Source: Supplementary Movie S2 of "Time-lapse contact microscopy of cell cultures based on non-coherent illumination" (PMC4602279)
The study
The authors place living human cells directly above a bare image sensor, with no objective, and light them with an unfiltered white LED about 5 cm above. They test whether this simple lensless set-up can follow cultures inside a CO2 incubator.

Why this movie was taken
It is a long recording of one untreated culture, beginning shortly after a suspension of human retinal pigmented epithelial (RPE1) cells was pipetted onto fibronectin-coated glass 175 µm thick, lying on the sensor. The cells are unlabelled; grey levels show how light is refracted and diffracted by the cells, not a marker. Single panel, one image every 4 min for 33 h 15 min, played at 24 frames per second. No clock or scale bar is printed; the field should be about 3.6 x 2.7 mm (5.6 µm per pixel, from the sensor description). The paper identifies a large object at the top border of this same field, in the follow-on movie, as a bubble.

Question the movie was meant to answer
What do the cells do after seeding, in number, position, shape and brightness, and can individual cells be followed?

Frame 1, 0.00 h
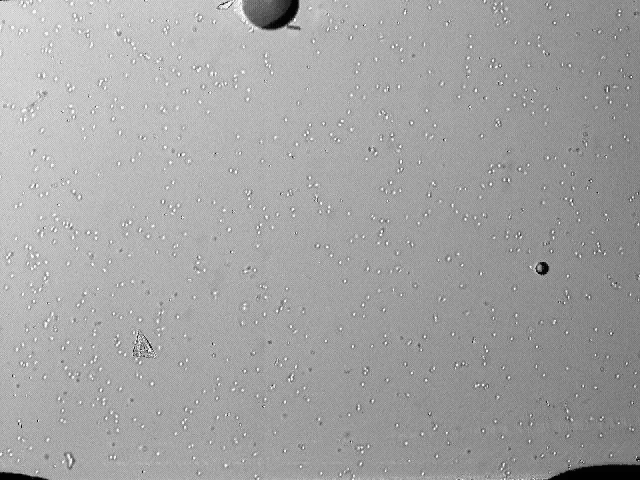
These are RPE1 cells, human retinal pigment epithelial cells that grow attached to a surface, newly delivered from suspension onto fibronectin. In suspension such a cell is held nearly spherical by its contractile actin cortex. In other work on fibronectin, integrins, notably α5β1, bind the matrix and recruit talin and vinculin into adhesions, while Arp2/3-driven actin polymerisation pushes out lamellipodia. The cell flattens, polarises and crawls, then rounds up again briefly for each mitosis. The recording asks whether this sequence, and growth in number, can be followed cell by cell without a lens.

At this moment roughly 500 cells are compact bright spots, not yet elongated. Bright does not simply mean spherical: in the film of this same field made during sedimentation, most cells resting on the glass were dark, and well over half of those sites are bright here. A freshly landed sphere probably bends light too strongly to focus it on the sensor, and the first flattening brings the focus there; a fully spread cell should dim again. Most cells therefore seem to have begun adhering. They lie singly, in pairs or in short chains, with bare matrix between them, so there is room to migrate and divide. The remaining dark spots could be later arrivals, dead cells or debris. A single oblong body about 80 µm long, near the lower left corner, is too large for one cell and is probably a clump.

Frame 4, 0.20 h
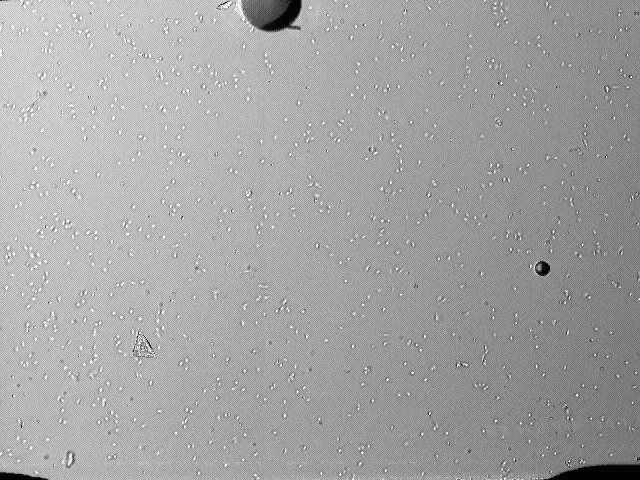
The cells are settling in rather than changing shape. Nearly all the bright cells keep their places, with pairs and chains preserved for 12 min. This fits early integrin anchorage to fibronectin, although cells simply resting on the glass in still medium would look the same. Most spots are as compact as at the start, with a typical length-to-width ratio still near 1.4, so elongation has hardly begun across the population; a few ovals may be early spreaders, and lamellipodia are not resolved.

Bright spots have become several percent more numerous and dark ones slightly fewer, while several diffuse smudges have gone. Some suspended cells have probably come down and begun adhering, and other material has drifted away; no single landing can be traced. Most of the compact dark spots stay dark in place for these 12 min, which suits dead cells or debris, or cells slow to adhere. No directed crawling or division is evident yet.

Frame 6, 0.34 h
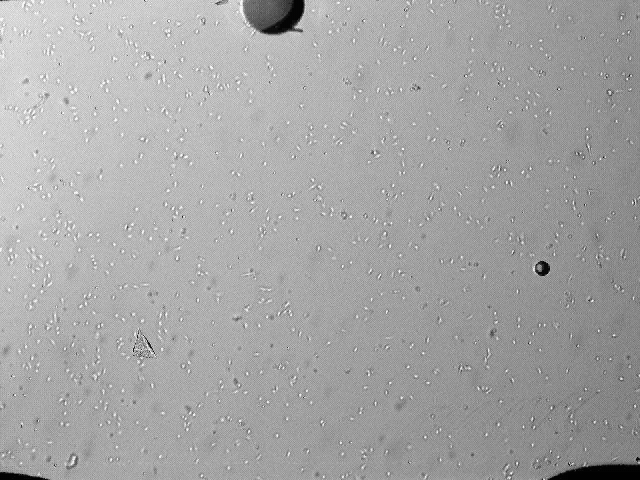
Attached cells are beginning to elongate while a fresh load of material drifts through the medium above them. Diffuse dark smudges, nearly absent at 0.20 h, appear in large numbers within 4 min, and 4 min later they are fewer, elsewhere and in places more compact. They are probably late-settling cells, clumps or debris. In the same 4 min the cells and the large bubble shift together by about 24 µm while the triangular object stays fixed, so the coverslip has probably been nudged across the sensor, and the same disturbance would stir the medium. The shift is therefore not migration, and settling had not ended.

Beneath the smudges the bright cells keep their pairs and chains through this nudge, which strengthens the case for integrin anchorage, although flow is weakest at the glass. More of them are now oval or short spindles pointing in different directions, as in the arc above the triangular object, and the brightest spots are becoming fewer; a change in lighting alone is unlikely to explain that. Actin protrusion is probably extending adhesion unevenly around each cell. No division is evident.

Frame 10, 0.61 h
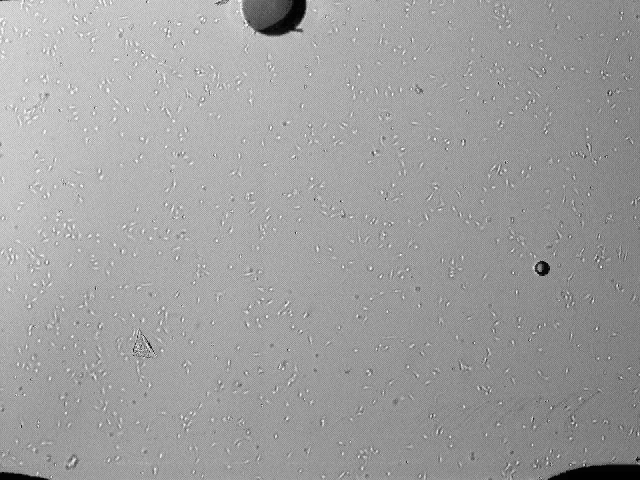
The attached cells are now breaking their round symmetry. Over 16 min, many ovals have drawn out into slender spindles and lost brightness, gradually and without a common axis, while neighbours remain compact and bright. The typical cell outline is now about 1.6 times as long as wide, and nearly a third of the separable spots are more than twice as long as wide. In the short file just below the triangular object, round spots have become close, tilted ovals that almost touch. Flattening spreads the cytoplasm and weakens its lensing. Probably Rac- and Arp2/3-driven protrusion persists at one or two sides of each cell while RhoA-driven myosin contraction restrains the rest; differences in landing time may explain the uneven progress.

Most diffuse material overhead clears within about 8 min and does not return in bulk, leaving a few compact dark spots. Some of it probably settled as late-arriving cells, but individual landings are hard to trace. Cell groups largely keep their places through this clearing, so elongation is outpacing migration. No division is evident.

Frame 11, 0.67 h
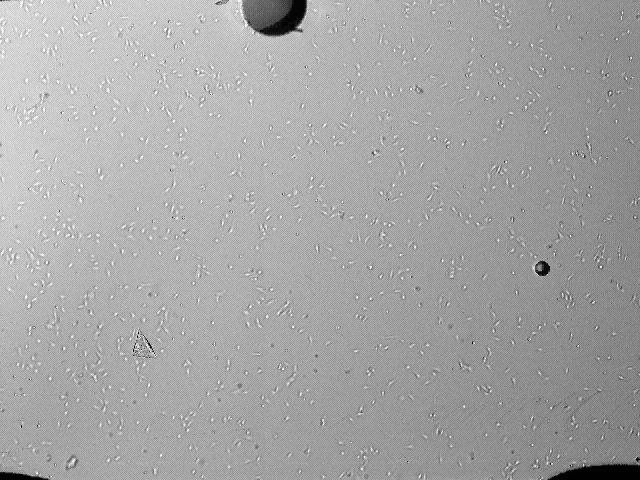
The attached cells are consolidating what they began, with no clear new step in these 4 min. Pairs, chains and most spindle orientations carry over, including the file of tilted ovals below the triangular object, so the elongated shapes last between images, as expected if adhesions hold the extended ends. Small shape changes of individual cells are near the resolution limit and do not show a direction. Compact, bright cells still sit beside spindles, so the population remains unsynchronised.

Just beyond the lower end of that file, a compact bright spot now lies where a faint dark one had been. This fits a late cell reaching the glass and starting to adhere, since dark-to-bright change marks that step elsewhere in this culture, though a replacement cannot be excluded. Other faint spots stay dark, so they may be debris or cells still suspended. No division or sustained migration is evident.

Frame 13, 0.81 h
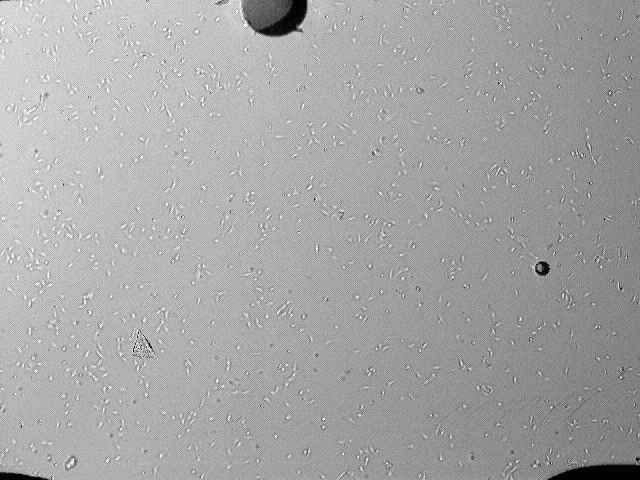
The attached cells are still spreading slowly, with no abrupt change in these 8 min. The same pairs, chains and small clusters persist, including the file below the triangular object and the tight spindle group beside it, so most cells are elongating in place rather than crawling. Slender spindles are somewhat easier to pick out across the field, pointing in many directions, while compact bright neighbours remain. This fits local actin protrusion and adhesion growth setting each cell's axis, probably with myosin tension resisting it, rather than a shared cue such as flow.

Delivery of material to the glass has not quite ended. Near the right margin, a compact, dark-centred group lies where little was visible before, probably a late-arriving clump of cells or debris. Some faint dark spots hold their positions while others are displaced or gone, so those spots are probably a mixture of objects resting on the surface and objects still suspended. No division is evident.

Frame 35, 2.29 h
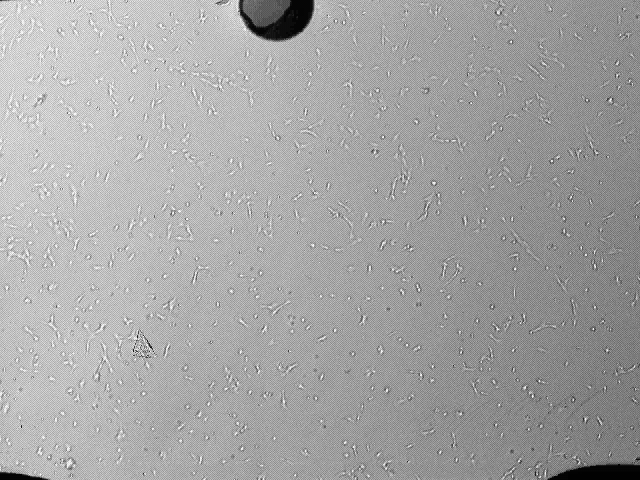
The cells have moved from spreading in place to crawling and pulling on one another. Neighbours change position relative to each other, and the file below the triangular object has broken up, while the field as a whole has not shifted; a sliding coverslip would move all cells together. The rearrangement is gradual, with branched groups clear by about 1.55 h, and about half of the separable cells are now more than twice as long as wide. Beside the triangle, short spindles have become Y-shaped groups and longer strands, some of which last while their arms lengthen and turn. Probably Rac-driven protrusions now win new adhesions at one end while myosin retracts the other. Contacts, perhaps held by cadherins, may keep some cells together, but separate cells and branches of one cell are hard to distinguish here.

Near the lower left corner, the large oblong body loses its smooth dark rim and frays at its edge. It is most likely a clump of cells whose outer members are starting to adhere.

Many isolated cells remain compact, or look round again, so spreading is uneven and perhaps reversible. Roundness alone does not show mitosis, and no division can be confirmed.

The small dark sphere shrinks and vanishes by about 2 h. It had not moved when the cells and large bubble shifted earlier, so it was probably gas or liquid beneath the coverslip, away from the cells.

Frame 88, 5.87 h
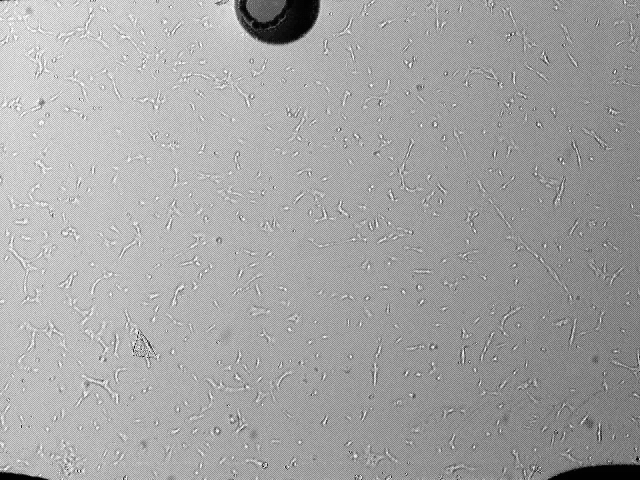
The cells are gathering into multicellular strands and branched groups, and contacts form and break on the way. The Y-shaped group beside the triangular object comes apart by about 3.5 h, while another, nearer the left margin, keeps its junction and lengthens its arms until now. Probably each cell crawls until its protrusion meets a neighbour; then cadherin junctions, if present, hold the pair while the free ends keep pulling on fibronectin.

Near the lower left corner, the clump opens into separate cells. It loosens by about 3.3 h, and by now many small cells radiate from it over roughly 150 µm, about twice its starting length. So its members were alive, and adhesion to fibronectin is winning over their hold on one another; this makes a dense seed in otherwise sparse ground.

In the right half of the field, a file about 0.8 mm long builds cell by cell, straight above and bent at its foot. The bent part separates at about 4.4 h, while the upper end gains a spindle, leaving a straight strand. Tension along the chain, or a scratch or fibre guiding it, could keep it straight.

Many compact cells remain, and several blurred spots have just reappeared, perhaps detached cells or debris stirred into the medium. Counted bright spots have not clearly risen, and no division can be confirmed.

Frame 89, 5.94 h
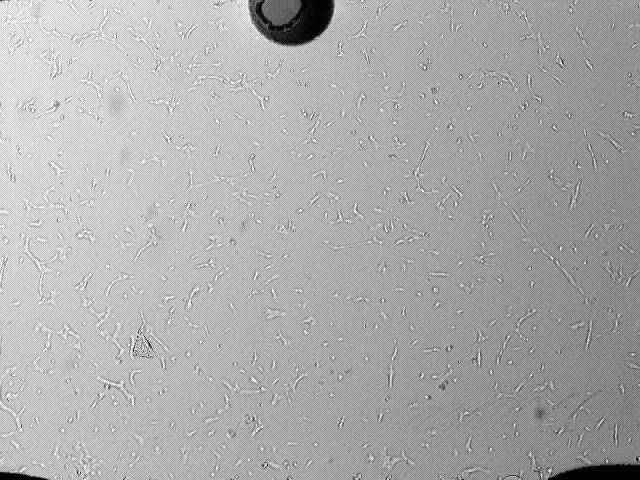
The cells did not migrate here: the coverslip slid over the sensor, carrying the attached culture with it. Strands, compact cells and the bubble all moved about 90 µm in the same direction within 4 min, far faster than epithelial cells usually crawl, and with no common reshaping. The Y-shaped group near the left margin and the long strand kept their form, so their adhesions and contacts probably moved intact with the glass. The opened clump near the lower left corner travelled too.

The triangular object stayed put, as it did during the smaller slip in the first half hour, so it belongs to the sensor side rather than to the culture. Spindles that had lain along its edge have moved clear of it, so they only overlapped it in projection. Crawling must be judged from changes between neighbouring cells.

Diffuse smudges, already appearing 4 min before the slip was recorded, lie in new places, and some compact dark debris appears in the lower right half, suggesting that handling also stirred the medium. No division is evident.

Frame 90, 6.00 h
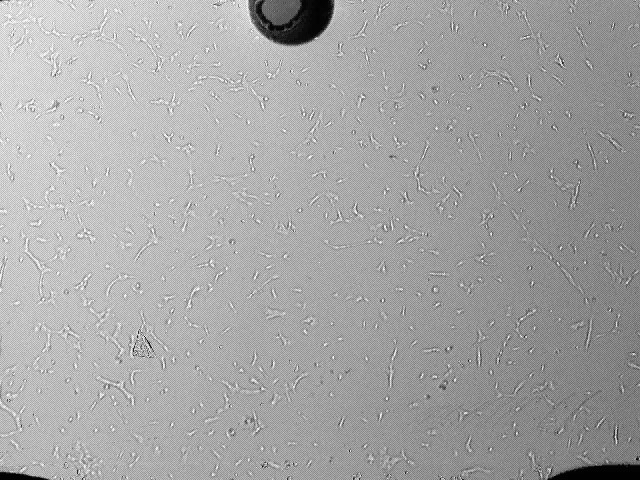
The attached cells ride out the disturbance with their adhesions apparently intact, while the medium above them clears. The culture keeps its new position relative to the triangular object, so the slide was a single jump. The Y-shaped group and its neighbours keep their arms and junctions, as expected if integrin adhesions and cell contacts survived. The long strand also persists, although its upper part looks less continuous; one interval is too little to call that breakage.

The diffuse smudges seen just after the slide have almost all gone within 4 min. Two compact, dark-ringed spots have appeared on either side of the curved spindle group above the triangular object, one on ground that looked bare and the other beside a small existing cell. These are probably loosened cells or debris coming down to the glass, though drift from elsewhere is possible, and a rounding cell cannot be excluded for the second. No division is evident.

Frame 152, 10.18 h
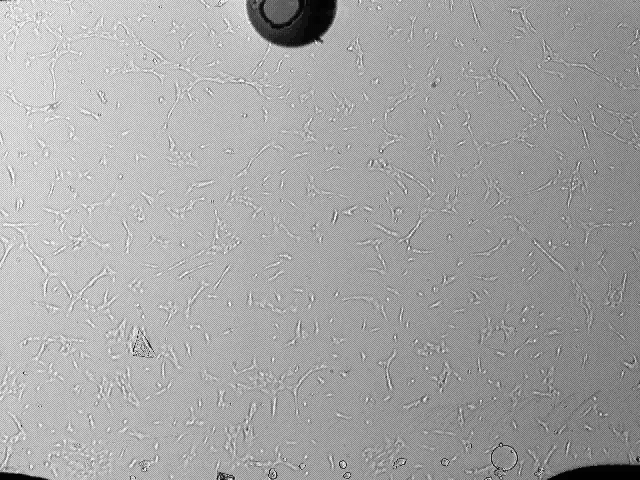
The culture is shifting from scattered cells and short branches to longer strands enclosing barer matrix, and at least one cell divides. In open ground near the centre, a cell that had been an elongated spindle for about 2 h is round and dark-ringed by 6.07 h, becomes a doublet at about 6.4 h, elongates, and gives two bodies that have parted by about 7.4 h. Rounding followed by a rounded doublet is how label-free work recognises late mitosis (PMC10551030), so this is very probably a division. Counted bright spots are up by about a fifth on the level at 6 h, although an elongated cell can give more than one.

Across the upper left, separate groups join progressively from about 7.4 h into a branched strand roughly 1 mm long. Near the left margin, the Y-shaped group keeps its junction until about 8.8 h, then remodels; its lower arm now appears to touch a neighbouring strand. Crawling cells probably meet end to end and stay in contact, perhaps through cadherins, while actomyosin tension straightens the chain. Following tracks of remodelled fibronectin could produce similar lines. The long strand on the right stays nearly continuous until about 8.8 h, then frays at its lower end, as if some adhesions yielded.

Near the lower left corner, cells from the clump spread into a patch about 0.35 mm wide. The largest new ring at the lower edge, about 150 µm wide, is probably a bubble or droplet.

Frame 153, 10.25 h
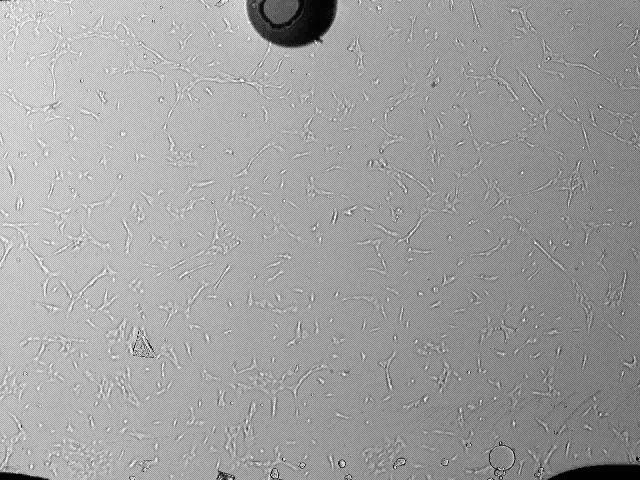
The strand network holds its form over these 4 min: the long branched strand at upper left, the Y-derived group near the left margin and the frayed bundle on the right keep their arms and junctions. Its remodelling therefore shows only over longer intervals, consistent with gradual adhesion turnover and actomyosin pulling rather than sudden collapse.

Smaller changes occur in single cells. In the open ground below the upper-left strands, an isolated, slightly oblique oval cell has become compact and brighter. It has probably pulled in its ends, which would thicken it and strengthen its lensing. This could be mitotic rounding, driven by adhesion disassembly and cortical tension, but simple retraction or partial detachment would look the same; two daughters would have to follow. The gap between the strand's lower tip and the small cluster beneath it looks narrower, perhaps a protrusion reaching across, though this is near the resolution limit. No division is visible.

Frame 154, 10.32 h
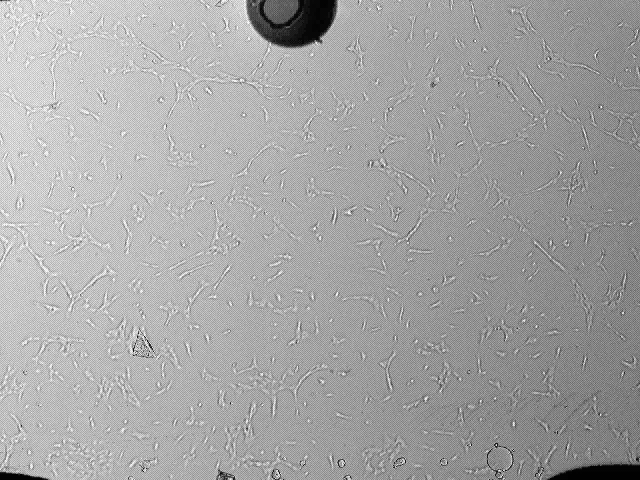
The attached network holds still over these 4 min: the upper-left strands, the Y-derived group and the right-hand bundle keep their arms and junctions, so contacts and integrin adhesions are probably turning over without net loss.

The isolated cell proposed as a mitotic candidate remains compact but now has a slightly irregular edge, with no daughter beside it. That fits a small protrusion or partial respreading at least as well as mitosis. One interval cannot exclude division, because mitotic rounding in cultured human cells typically lasts tens of minutes. In open ground left of the triangular spindle cluster, a small compact cell that was already there 8 min ago now shows a darker edge. It has probably thickened or pulled in slightly; it is not a new arrival, and nothing yet says whether it will divide.

The large ring and several smaller ones near the lower edge shift slightly in different directions while nearby cells stay in place. These rings are therefore probably unattached bubbles or droplets rather than spread cells. No division is evident.

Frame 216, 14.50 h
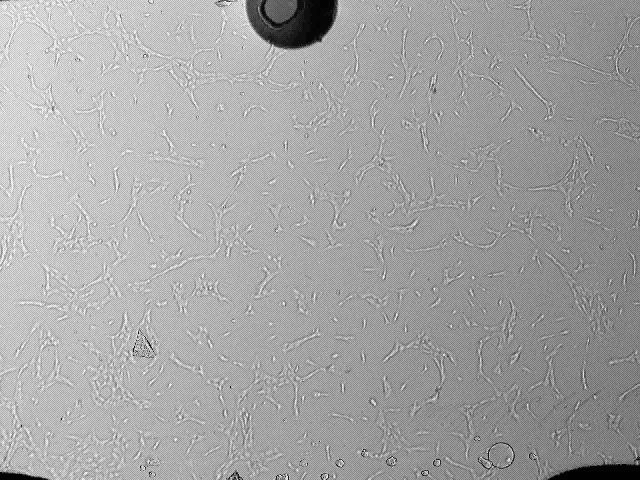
The cells are trading one set of links for another, so the network coarsens by local rearrangement as well as by slow accumulation. Above and to the right of the triangular object, separate spindles and a loose cluster merge over about 3 h into one strand roughly 0.5 mm long. A second strand reaches the same cluster by about 13.8 h, but its link then thins to a thread. Cells probably meet end to end while myosin tension draws the chain taut; the thread may be a cell being stretched, or a trailing retraction fibre.

The upper-left network keeps its main axis, but its descending arm withdraws by about 11 h. The narrowing gap I described at 10.25 h therefore did not become a lasting bridge; the cluster below lengthens sideways instead. On the right, cells form curved strands bordering barer matrix, while the lower end of the long bundle splays further. Near the lower left corner, the patch grown from the clump widens to almost 0.5 mm by about 12 h.

The compact cell left of the triangular spindle cluster draws out into one spindle by about 11.4 h, with no daughter, so its rounding was probably a pause in spreading. The other candidate also yields no daughter pair that I can follow. Counted bright spots rise by about an eighth, suggesting modest growth, but I identify no division in this interval.

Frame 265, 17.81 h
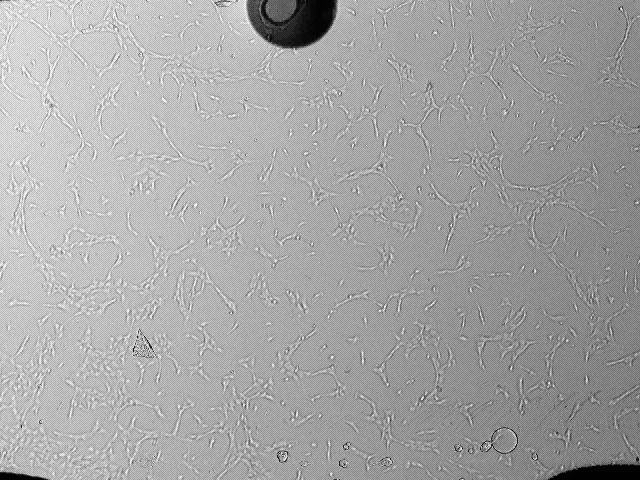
The cells keep pulling existing strands apart while building new ones, so few links last more than a few hours. The strand above and to the right of the triangular object survives until about 16.7 h, then separates and shortens into a compact branched group; the cluster at its former upper end draws into a star of short cells, and the thin thread is gone. Myosin tension probably pulled in the cells once a contact or end adhesion failed.

Near the left margin, short pieces join by about 16-17 h into a long curved strand, and nearby a spindle docked on a horizontal strand lengthens into a lasting Y-shaped arm. On the right, the ring of cells opens while its lower side thickens and links down toward the frayed bundle.

In the lower left, cells occupy more of the matrix in a broad, crowded area. It is assembled from identifiable sources: the patch that spread from the clump near the corner, a dense group just below the triangular object, and strands along the left margin, which now meet. Dense local seeding therefore explains much of the lead this region has, with division and immigration adding to it. Counted bright spots across the field rise by under a tenth, which fits slow growth, but I identify no division here.

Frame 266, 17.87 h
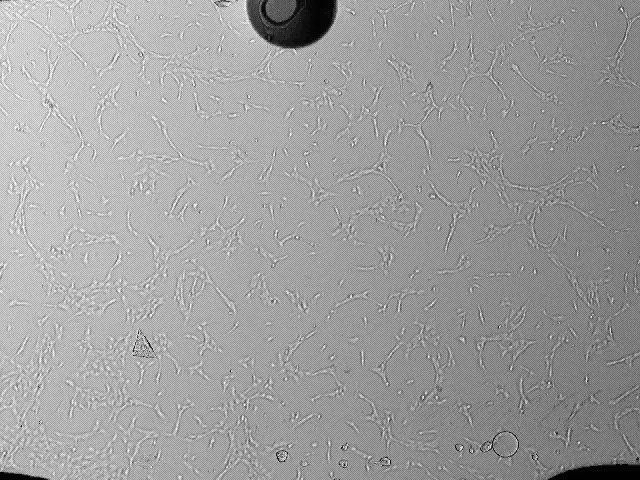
The network is nearly static over these 4 min, as expected if adhesion turnover and actomyosin pulling reshape it over hours. The long curved strand near the left margin and the Y-shaped arm docked on the horizontal strand keep their junctions, and the culture holds its position relative to the triangular object, so the glass has not slipped.

The clearest local change is in the branched cluster above and to the right of that object. Its upper arms persist, but its lower left side looks more open and a small dark-edged spot now stands out there. Cells may be shifting within the cluster as contacts loosen, or a cell may be rounding or debris may have settled. The gap to the neighbouring strand is not convincingly bridged.

A compact bright spot has also become more distinct on the upper side of the horizontal strand. It could be a cell thickening, rounding for mitosis or settling from above; no daughters are visible, so division remains unproven.

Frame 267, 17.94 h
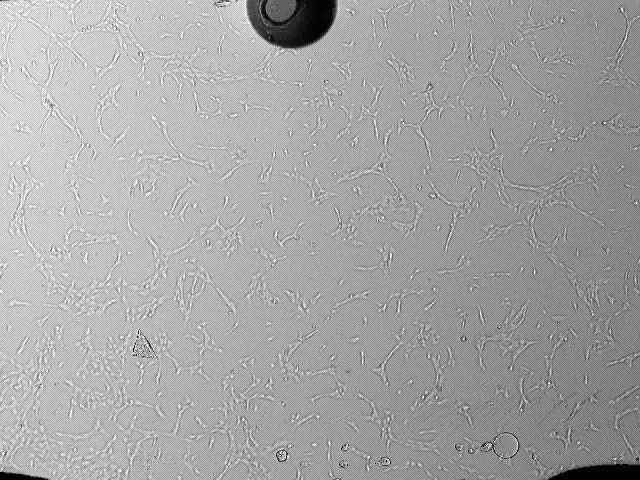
The network again keeps its form over these 4 min, with cells adjusting contacts locally. The curved strand near the left margin, the Y-shaped arm on the horizontal strand and the right-hand bundle hold their junctions, so adhesions probably bear a steady actomyosin load.

Above the triangular object, the gap between the rising strand and the branched cluster now looks narrower: an elongated cell on the cluster's lower left lies almost in line with the strand tip. A protrusion may be reaching across, but an earlier narrowing of this kind elsewhere did not last, so this is not yet a bridge. Farther left, a faint line now runs from a short spindle toward a small triangular cell, perhaps a thin extension or retraction fibre.

The compact bright cell on the horizontal strand and the dark-edged spot in the cluster both persist, so neither was flicker. Neither shows two daughters, and mitotic rounding, retraction and settling remain indistinguishable.

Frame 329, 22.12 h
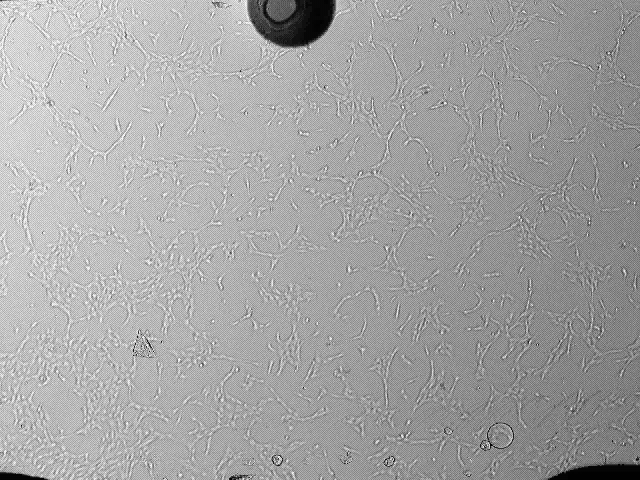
The cells are changing the network's texture: thin, taut strands give way to broader, many-celled meshes around rounded patches of bare matrix. Above the triangular object, the narrowing gap does close by about 18.6 h, but within 1-2 h the bridge is remodelled into a loop. The horizontal strand first lengthens by joining its right-hand neighbours, while its Y-shaped arm releases by about 20 h; it then loosens into a frayed band. Near the left margin, a descending strand meets a separate spindle at about 21.5 h, making a V still present now. End-to-end contacts probably recruit more cells until side-by-side packing spreads the actomyosin load, while adhesion turnover lets individual links slip.

Division now contributes visibly. In the lower right, a cell that had retracted to the foot of a strand sits round and dark-ringed from about 18.0 h, brightens, and becomes two bodies by about 18.9 h. Further down, an isolated spindle pulls in its ends by about 21.4 h and gives two separating cells by about 21.9 h. The dark-edged spot in the branched cluster turns double at about 18.3 h before rejoining the strand, probably another division. The bright candidate on the horizontal strand cannot be followed to daughters.

The lower-left patch extends up around the triangular object, and the central and right-hand groups thicken too, so the gain in cells is not only immigration.

